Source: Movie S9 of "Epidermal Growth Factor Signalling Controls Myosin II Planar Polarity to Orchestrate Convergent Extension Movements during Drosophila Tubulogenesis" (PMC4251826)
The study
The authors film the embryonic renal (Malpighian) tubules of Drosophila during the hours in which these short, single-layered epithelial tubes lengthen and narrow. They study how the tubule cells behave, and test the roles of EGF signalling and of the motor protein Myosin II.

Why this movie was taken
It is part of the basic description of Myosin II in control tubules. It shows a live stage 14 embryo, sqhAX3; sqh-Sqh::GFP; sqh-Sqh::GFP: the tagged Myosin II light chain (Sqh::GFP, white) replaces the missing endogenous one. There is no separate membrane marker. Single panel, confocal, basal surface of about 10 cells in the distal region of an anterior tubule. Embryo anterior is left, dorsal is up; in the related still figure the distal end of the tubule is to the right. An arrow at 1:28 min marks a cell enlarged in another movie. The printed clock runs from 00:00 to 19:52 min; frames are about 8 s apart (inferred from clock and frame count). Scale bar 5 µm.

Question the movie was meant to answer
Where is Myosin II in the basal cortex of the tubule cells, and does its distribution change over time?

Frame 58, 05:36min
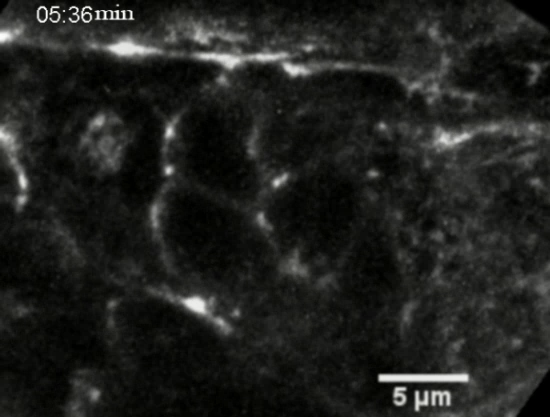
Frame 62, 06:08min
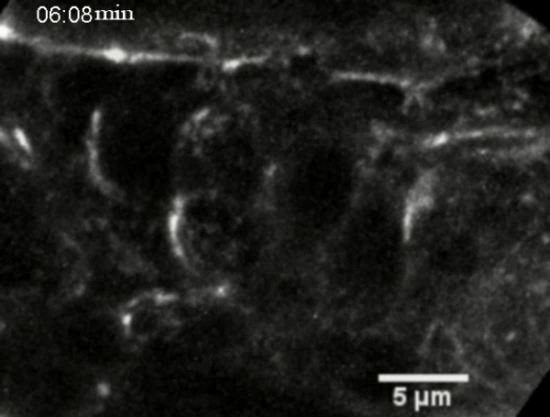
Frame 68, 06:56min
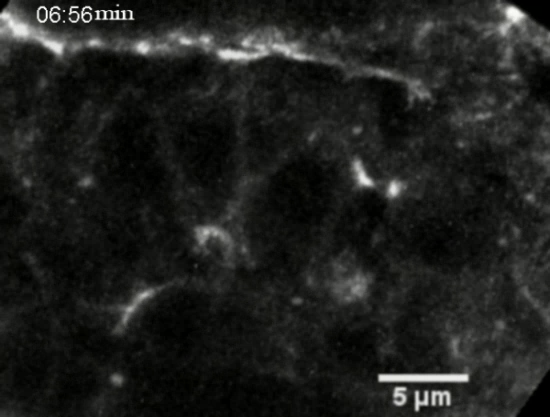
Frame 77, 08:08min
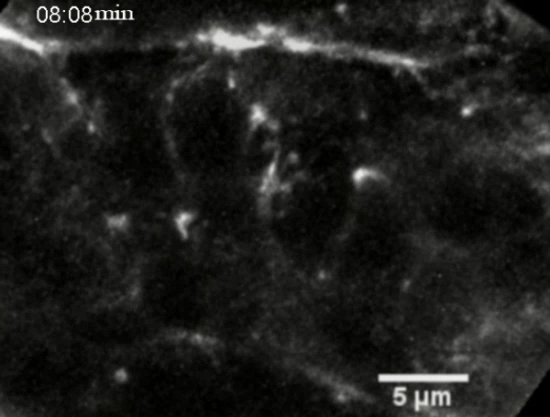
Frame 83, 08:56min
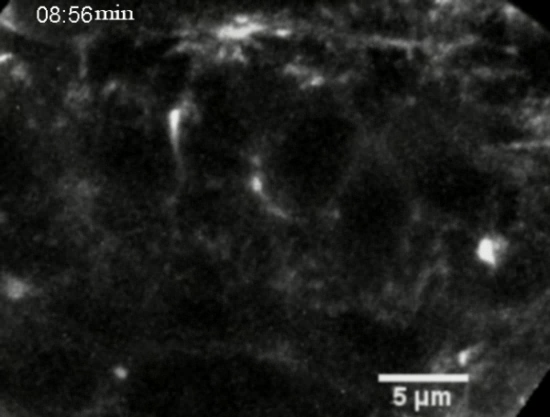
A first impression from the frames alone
A central basal meshwork precedes the proximal line, suggesting flow or handover from face to edge. In three episodes Myosin II first covers part of the basal face as a loose meshwork or haze; a line or crescent then appears on the proximal side as the face clears. The arrowed cell is clearest: a rounded meshwork about 3 µm across at 05:28-05:36 is replaced by a long proximal arc at 06:00-06:08. This suggests proximal enrichment can be produced by directed flow of a central pool, not only by recruitment at the edge. In germband cells apical medial Myosin II flows toward junctions, so a basal counterpart would be informative. Many other pulses begin directly at the edge, so two routes may coexist.

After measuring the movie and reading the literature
Basal myosin patches gather at proximal cell edge
In at least a few contractile pulses in fly kidney-tubule cells, the motor protein Myosin II first forms a loose patch on the outer face of the cell and within about a minute is found in a tight line at one edge; the authors already mention movement towards that edge in one sentence.

What is missing comes first. Whether the same motors travel from face to edge cannot be tested here: there is no photoconversion, z-stack or faster imaging. The one population test came out null: over 37 automatically found line pulses no excess on the distal face precedes the line, and early signal lies distally in 13 and proximally in 14. Neighbouring lines weaken that test, but it gives no support for a general rule.

What is seen is real. Cells of the elongating fly renal tubule contract in pulses, with Myosin II gathering at the proximal side of the basal surface. In 3 of 3 nominated episodes a loose patch on the face comes before the proximal line. In the arrowed cell the patch narrows from about 4 to 2.6 µm, an arc appears on its proximal margin at frames 58-59, and a thin line remains from frame 61. Two distal cells follow the same order at frames 90-98 and 127-133. A mixed order occurs too: a line joined by face mesh that ends as a clump (frames 61-66).

Drift matters. Correcting by whole-field shifts increases the travel in the first two episodes to about 1.1 and 1.5 µm, but halves it in the third, from 1.6 to about 0.8 µm. The faint edge in the third episode was not tracked, so it is not a fixed landmark. Raw optical flow is consistently proximal only in that drifting episode. Summed signal stays nearly constant in the second episode but falls by about 45% in the other two, which leaves room for disassembly on the face and separate assembly at the edge.

Movie S11, the only testable independent movie, has one clear event: a patch meets the sharply imaged membrane of the neighbouring cell at frames 9-14. Patch and membrane approach each other and the membrane later recoils, so contraction drawing in the edge contributes. The far membrane of that cell fades meanwhile, so a change of depth is not excluded.

The paper already states the direction: in Movies S9 and S10 'cytoplasmic spots of myosin move to the proximal cortex', with 12 of 61 pulses moving the other way. Figure 5D' shows the line but not the meshwork. The apical analogue, medial pulses flowing to vertical junctions in the germband, is known. What is left as new is the basal network step and its timing, in four events. I judge the observation confirmed, flow partly supported, and the central idea present in the source.

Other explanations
1. Turnover: the face network disassembles while separate Myosin II assembles at the edge (about 25%). For: sum drops in A and C; arc and patch coexist at f58-60; in S11 the peak jumps about 29 px between f11 and f12 (12 s). Against: near-constant sum in B, continuous oblique band in C. Only photoconversion would settle it.
2. Focus or tissue tilt making one curved cortex look first like a face, then an edge (about 20%). For: several neighbours change together at f56-61; in S11 the far membrane of the pulsing cell fades at f11-15; no membrane marker or z-stack in S9; Methods imaged the basal-most 2-4 µm. Against: the labelled S11 neighbour stays sharp; arc position in A. The whole-field mean (varies up to about 15% in A) and the static spot do not report tubule depth.
3. Whole-field drift: opposes the movement in A and B, but explains about half of it in C.

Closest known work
Nearest: PMC4251826 (source, opened as passages): states movement of myosin to the proximal cortex in these movies. Left as new: only the face meshwork, its condensation and its 40-60 s timing. PMC5783953 (opened, passages): apical medial actomyosin in germband cells pulses (50-100 s) and flows to vertical junctions; same kind of sequence, but apical. PMC5865161, PMC5399299, PMC4759631 (abstracts only): basal myosin oscillations in follicle cells; one-sided face-to-edge transfer is not mentioned there. PMC11001887 (abstract only): basal pulsatile networks in flattening follicle cells.

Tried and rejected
Event-triggered averaging over 37 pulses, with and without drift correction: no distal-side lead. Optical flow: mixed in A and B; C partly drift. My earlier reading of the edge in C as a fixed landmark is withdrawn. The fixed spot as focus control is uninformative (its level also changed with the box used). S12 as negative control: mostly puncta, sampled frames only. S14, S15: not pursued as tests.

